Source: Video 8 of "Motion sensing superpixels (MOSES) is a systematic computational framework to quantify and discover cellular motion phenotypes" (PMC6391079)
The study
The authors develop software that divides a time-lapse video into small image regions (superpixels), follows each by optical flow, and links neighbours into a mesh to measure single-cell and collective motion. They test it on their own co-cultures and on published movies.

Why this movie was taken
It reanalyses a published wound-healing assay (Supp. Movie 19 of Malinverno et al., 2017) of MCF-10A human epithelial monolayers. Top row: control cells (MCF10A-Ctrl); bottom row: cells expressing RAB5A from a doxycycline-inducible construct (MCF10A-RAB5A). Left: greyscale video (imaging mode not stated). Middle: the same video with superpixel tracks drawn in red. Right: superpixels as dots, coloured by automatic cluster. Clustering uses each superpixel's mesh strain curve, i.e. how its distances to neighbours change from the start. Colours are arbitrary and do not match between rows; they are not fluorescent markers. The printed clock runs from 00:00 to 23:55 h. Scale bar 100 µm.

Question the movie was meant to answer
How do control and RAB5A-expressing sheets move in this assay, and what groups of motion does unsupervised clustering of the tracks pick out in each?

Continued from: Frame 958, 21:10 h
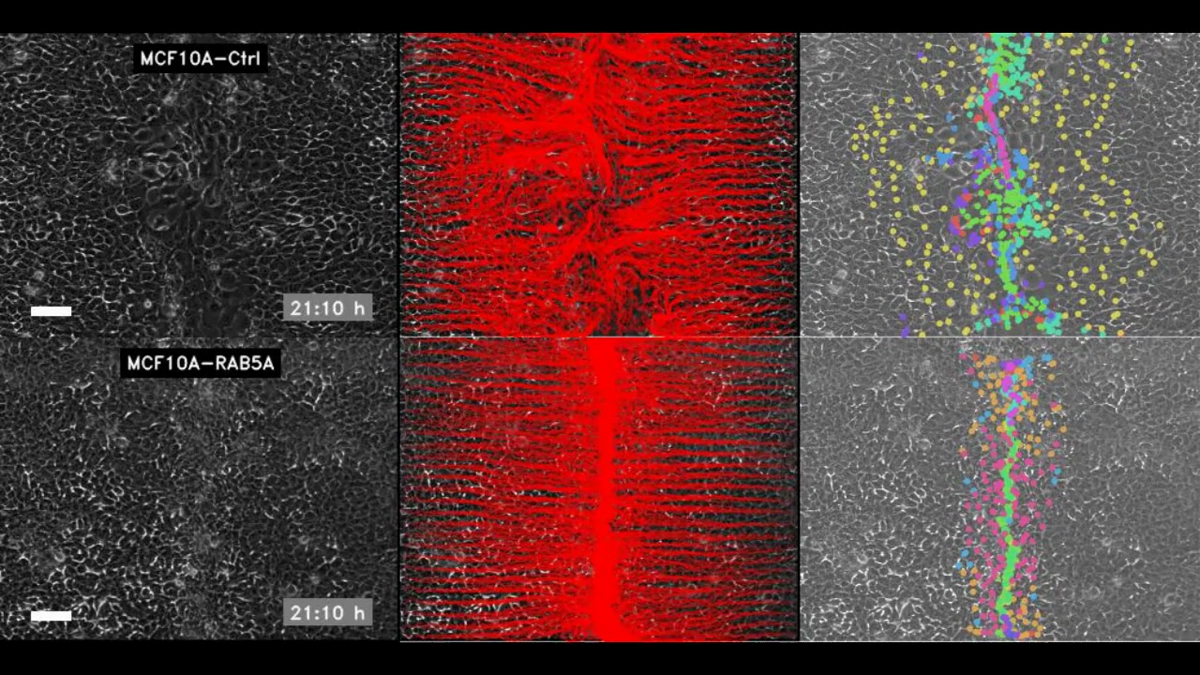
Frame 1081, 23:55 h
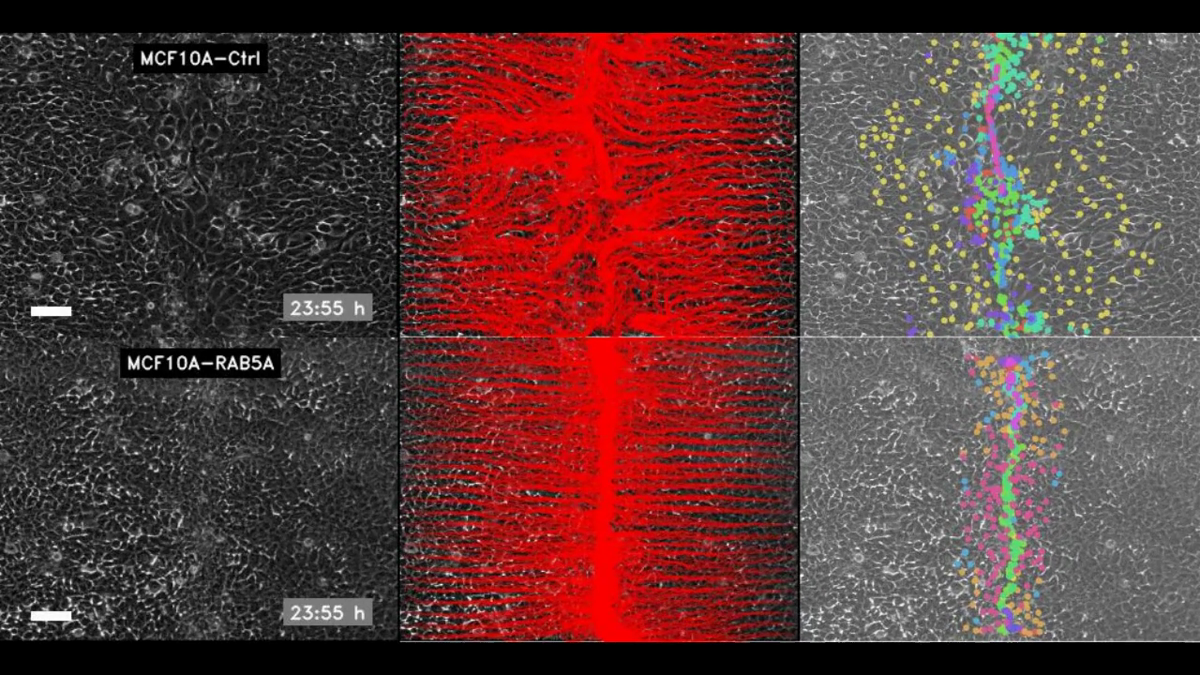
Control cells finish joining into one sheet: the last small patches at the lower edge are covered by about 21:30–21:50 h. The sheets now move mostly inward by only about 15–20 µm over nearly three hours, so migration fades once free edge is lost, as it did earlier in RAB5A cells. Small convergent movements persist around the former pocket and lower opening, where cells stay larger, elongated or swirled. They are probably still rearranging and building junctions to even out density. Two cells behind the former pocket round up and each split into a pair at about 23:15–23:20; one pair soon flattens again. Division therefore adds cells beside the loosely packed join, after migration has closed the wound.

RAB5A cells remain nearly arrested, with the seam shifting by about 15 µm or less and only a faint, broad trace of the dense band left. Their greater speed and coordination therefore show mainly while there is space to enter and for a few hours afterward, in this assay.

The clusters reflect these histories: RAB5A groups form a narrow seam with flanking bands, control groups irregular patches along a crooked join. Many began over bare substrate, so they mark modes of convergence, not cell types.

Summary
MCF-10A cells are joined into sheets that advance when given free substrate. Border cells probably pull forward while junctions pass tension to the rows behind. At 00:00 h both sheets face gaps of roughly 700 µm with scalloped margins.

By 03:10 h, RAB5A fronts advance at about 40 µm/h, against under 20 for control. Deep RAB5A rows follow in parallel at two-thirds or more of the front's speed, new cells enter behind, and margins straighten. The fronts hold 50–60 µm/h until they meet, closing the wound by about 07:40. Arrest then spreads outward from the seam: deep rows press in for about four more hours, over 100 µm from each side, building a crowded band that fades only late.

Control cells advance at roughly 10–25 µm/h per front, with rows about 250 µm back moving about half as fast around 10:00. Stretches of margin stall and resume, forming bays and a pocket, and one border cell briefly detaches. Opposing lobes first meet around 16:50, enclosing separate openings that fill by about 21:30–21:50, leaving larger, swirled cells along the join.

Raised RAB5A is known to speed endocytosis and junction remodelling; those steps were not imaged.

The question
The movie answers the motion part clearly for this pair of fields. RAB5A cells move two to four times faster, in parallel and deep into the sheet (03:10, 09:10); control cells move slowly, with unevenly aligned fronts (09:10, 18:10).

Clustering is answered partly. RAB5A groups collapse into a narrow central seam with flanking bands, split along the wound's length. Control groups form irregular patches along the join, while most of the sheet interior is one group (23:55). Many groups began over bare substrate and one control patch was disturbed by a drifting body, so they are not cell types. One field per condition shows neither reproducibility nor mechanism.

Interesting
1. Control delays are local and temporary, tracks curl behind the pocket margin (18:10), and a border cell leaves and rejoins the sheet there (15:50–16:20). Neighbours may pull in poorly aligned directions with weak cohesion, or adhesion may be uneven. The delays are clear; the cause is uncertain. Traction force microscopy on uniformly coated substrate, with E-cadherin and myosin imaging, would separate these.

2. RAB5A cells come to rest from the seam outward over about four hours after contact (07:40–12:05), although RAB5A is known to restore flow in arrested sheets (PMC12442610). Sustained directed motion may need free space, or recrowding may override RAB5A. The spreading arrest is clear, but its cause is a guess. Reopening the wound, or varying density while tracking nuclei, would test this.

3. Cells filling the control wound stay larger and more irregular, whereas RAB5A fronts meet in a crowded band. Slow closure may rely more on spreading, since control rear rows lag further behind their front, and fast closure on deep-row inflow. Two divisions beside the control join at about 23:15 come too late to have closed it. Confidence is moderate, because outlines are hard to resolve. Segmenting membrane- and nucleus-labelled cells, with division blocked, would measure spreading, inflow and proliferation.

